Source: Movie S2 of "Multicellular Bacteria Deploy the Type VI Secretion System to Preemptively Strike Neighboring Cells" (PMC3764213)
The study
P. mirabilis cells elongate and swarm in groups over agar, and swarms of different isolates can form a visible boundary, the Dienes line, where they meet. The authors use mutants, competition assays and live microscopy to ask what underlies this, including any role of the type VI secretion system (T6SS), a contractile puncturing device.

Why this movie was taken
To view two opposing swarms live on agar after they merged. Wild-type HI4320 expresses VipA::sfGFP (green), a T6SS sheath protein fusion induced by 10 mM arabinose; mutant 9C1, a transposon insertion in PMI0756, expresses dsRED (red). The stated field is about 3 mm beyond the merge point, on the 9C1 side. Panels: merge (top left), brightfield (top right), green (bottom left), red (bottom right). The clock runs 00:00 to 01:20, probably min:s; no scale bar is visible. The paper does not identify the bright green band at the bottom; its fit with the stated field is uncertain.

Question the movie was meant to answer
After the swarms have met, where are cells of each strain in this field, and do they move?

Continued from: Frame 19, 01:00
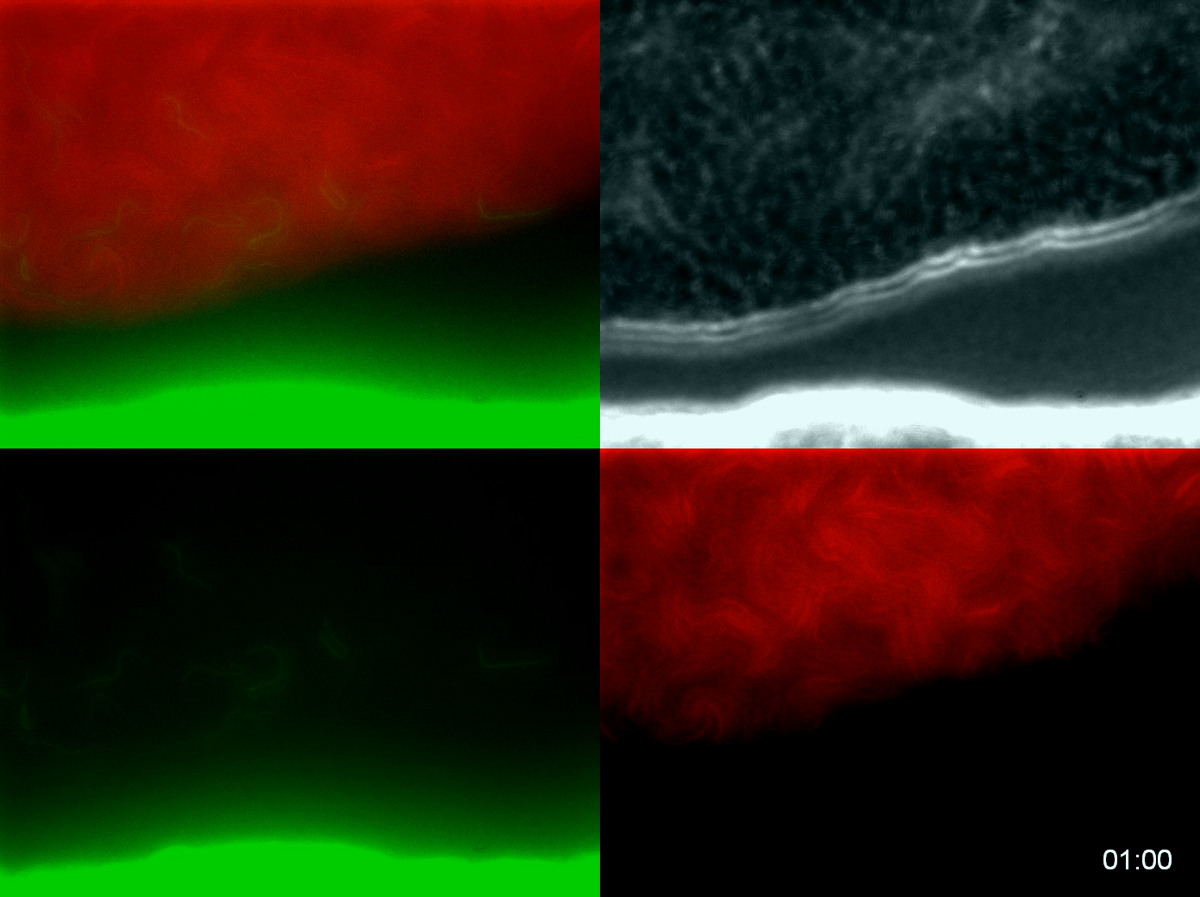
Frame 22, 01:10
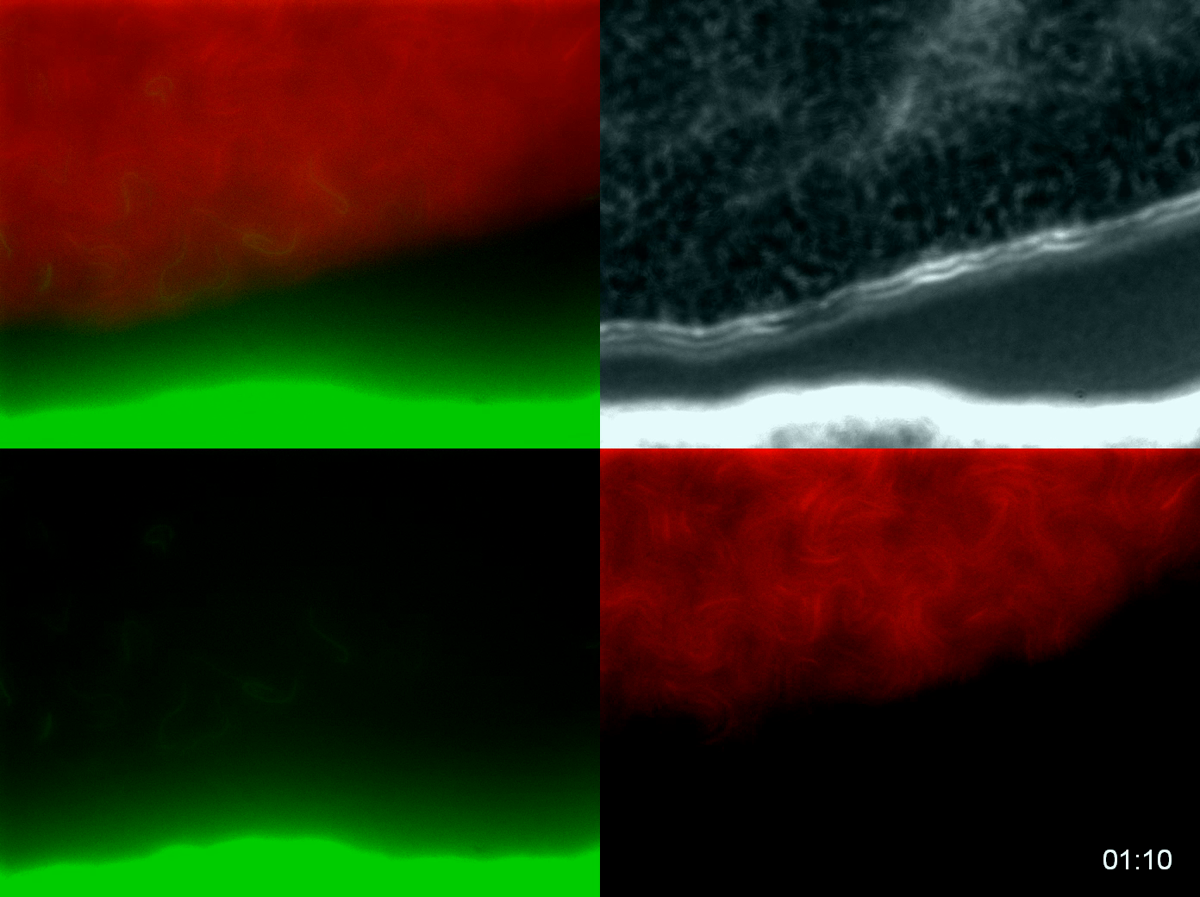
The wild-type cell (or tight raft) that reversed now leaves the way it came. Its VipA::sfGFP strand draws its inner arm out of the 9C1 community, straightens along the layer's edge, and slides almost out of view in these ten seconds, with only its tail showing at 01:10. It covers roughly a third of its own length every three seconds. This supports the reversal reading: the body retraces its route while nearby strands go elsewhere, as expected if its flagella now push the other way. Wild-type occupancy of this territory is thus partly transient.

Other wild-type cells stay and keep bending. The deepest strand moves slightly inward and curls into a compact loop, probably turned by crowding. The tight hairpin opens into a wavy strand, the hook below it flattens into a shallow bowl, and a neighbour folds into an arch pointing inward.

9C1 cells still swirl, and their whorl loosens. Their dsRED dims slightly overall, and the brightfield rim breaks up along part of the margin. Redistribution, film thinning or a change in focus fits as well as any loss. The edge shifts forward in one stretch and back in another, with no net advance.

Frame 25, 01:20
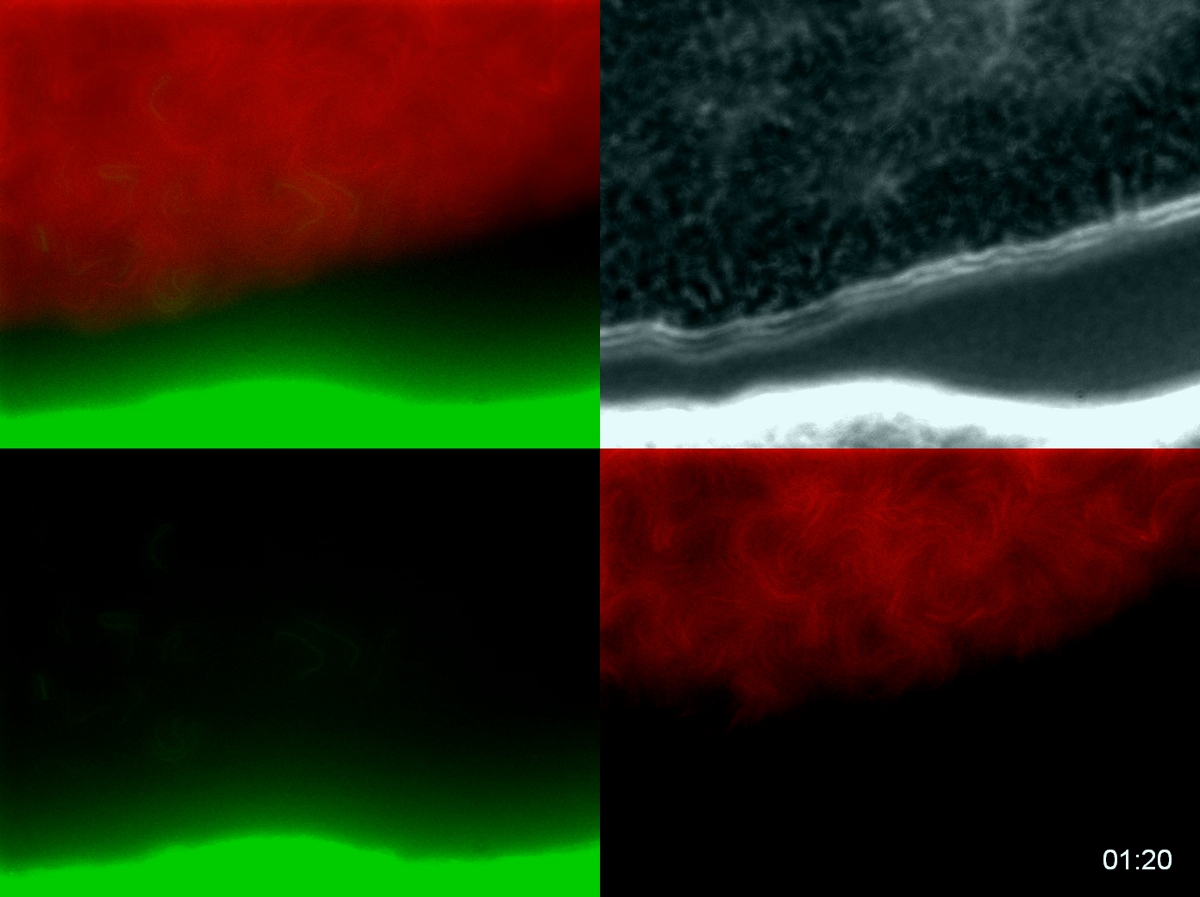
Wild-type cells are still motile at the end, and rafts keep forming from cells that recently moved separately. The bowl-shaped VipA::sfGFP strand or raft swings inward toward the wavy strand, and by the end two strands lie nested as a wide hairpin, probably the same cells aligned by collision. The deepest loop uncurls into a shallow arc, so its compact shape was a temporary bend. The small outer raft slides inward, while strands near the arch curl into a compact whorl against the layer's edge.

9C1 cells reshape their dsRED arcs into broader swirls and push out a small tuft at the margin. The red panel darkens, but the merge brightens slightly, so no loss of 9C1 signal can be inferred, and no arrest is visible. Mottling within the bright band also shifts, which supports reading it as a living wild-type swarm.

Over these 80 seconds, sparse wild-type cells thus move among abundant, motile 9C1 cells. Meanwhile both layers creep toward each other: 9C1's outer edge moves out unevenly, by up to about an eighth of a long strand's length, the wild-type band advances by a little less than a tenth, and the gap narrows by about 15%. Individual strands cover such distances in a few seconds, so most movement is circulation. Any T6SS firing or killing remains unresolved, and continued motility does not exclude it.

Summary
Long, flexible *Proteus* swarmer cells move through a thin, crowded layer, aligning on contact and separating again. 9C1 fills this layer throughout, and its dsRED streaks and swirls reorganize continuously while the layer's outer edge only creeps outward (00:00–01:20). The facing band, probably the dense wild-type swarm, also creeps forward, so the bare gap between them narrows by about 15%. Single strands move on the order of a hundred times faster than these fronts, so motility here mostly circulates cells.

Sparse wild-type cells, marked by VipA::sfGFP, move among 9C1. Strands travel inward by 00:13, more enter by 00:23, and crossed strands become an aligned bundle by 00:30. This bundle parts; its leading strand turns back toward the margin and its partner rejoins it by 00:40, while another strand curves inward from the edge. That strand apparently reverses by 01:00 and has nearly left along the edge by 01:10. By 01:20 other wild-type strands form a nested hairpin and a compact whorl.

Flagella probably drive this motion, though carriage by neighbours must contribute to an uncertain extent. 9C1 lacks the PefE immunity protein (PMC5714391), so mixing gives wild-type cells the contact that T6SS attack requires. A closer companion movie shows VipA::sfGFP puncta coming and going, read by the authors as firing; neither firing nor killing is resolved here.

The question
The movie answers this largely: clearly for motility, less so for position relative to the merge. 9C1 cells are abundant throughout the textured layer, and sparse wild-type cells lie among them, both near its edge and deeper inside. The 00:13, 00:40, 01:00 and 01:20 frames show both signals in the same territory. Both strains move, since wild-type strands change position and shape and 9C1 swirls rearrange throughout; neither visibly arrests. No strand is seen crossing the gap, and several enter at the sides, so wild-type cells probably came through 9C1 territory from where the swarms had already joined, as in the companion merge movie. However, the field has no scale or visible merge point, the band's identity rests on that comparison, and its glow could hide wild-type cells. Vertical stacking and the fate of individual 9C1 cells also remain unresolved.

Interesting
1. A wild-type strand appears to reverse through a nearly fixed bend (00:50–01:10). Reversal may let swarmers escape crowding, as jammed *E. coli* swarmers do (PMC7326100). I am moderately confident, since it could be a raft. Faster imaging with labelled flagella and sparse body labelling would test this.

2. Wild-type strands repeatedly gather beside one another despite being rare (00:13, 00:30, 01:20), and one pair parts and rejoins (00:30–00:40). They may prefer their own strain, or simply enter together. Confidence is low because unlabelled contacts with 9C1 are unresolved. Mix two differently labelled wild-type populations, compare them with wild type plus 9C1, and measure neighbour frequencies against chance.

3. Both fronts creep toward each other (compare 00:03 with 01:20), far more slowly than cells move behind them. The fluid film, rather than cell speed, may limit how fast a swarm covers bare agar. The shift is clear; its cause is not. Short-exposure imaging, tracer beads and non-motile controls could distinguish cell advance from fluid flow.

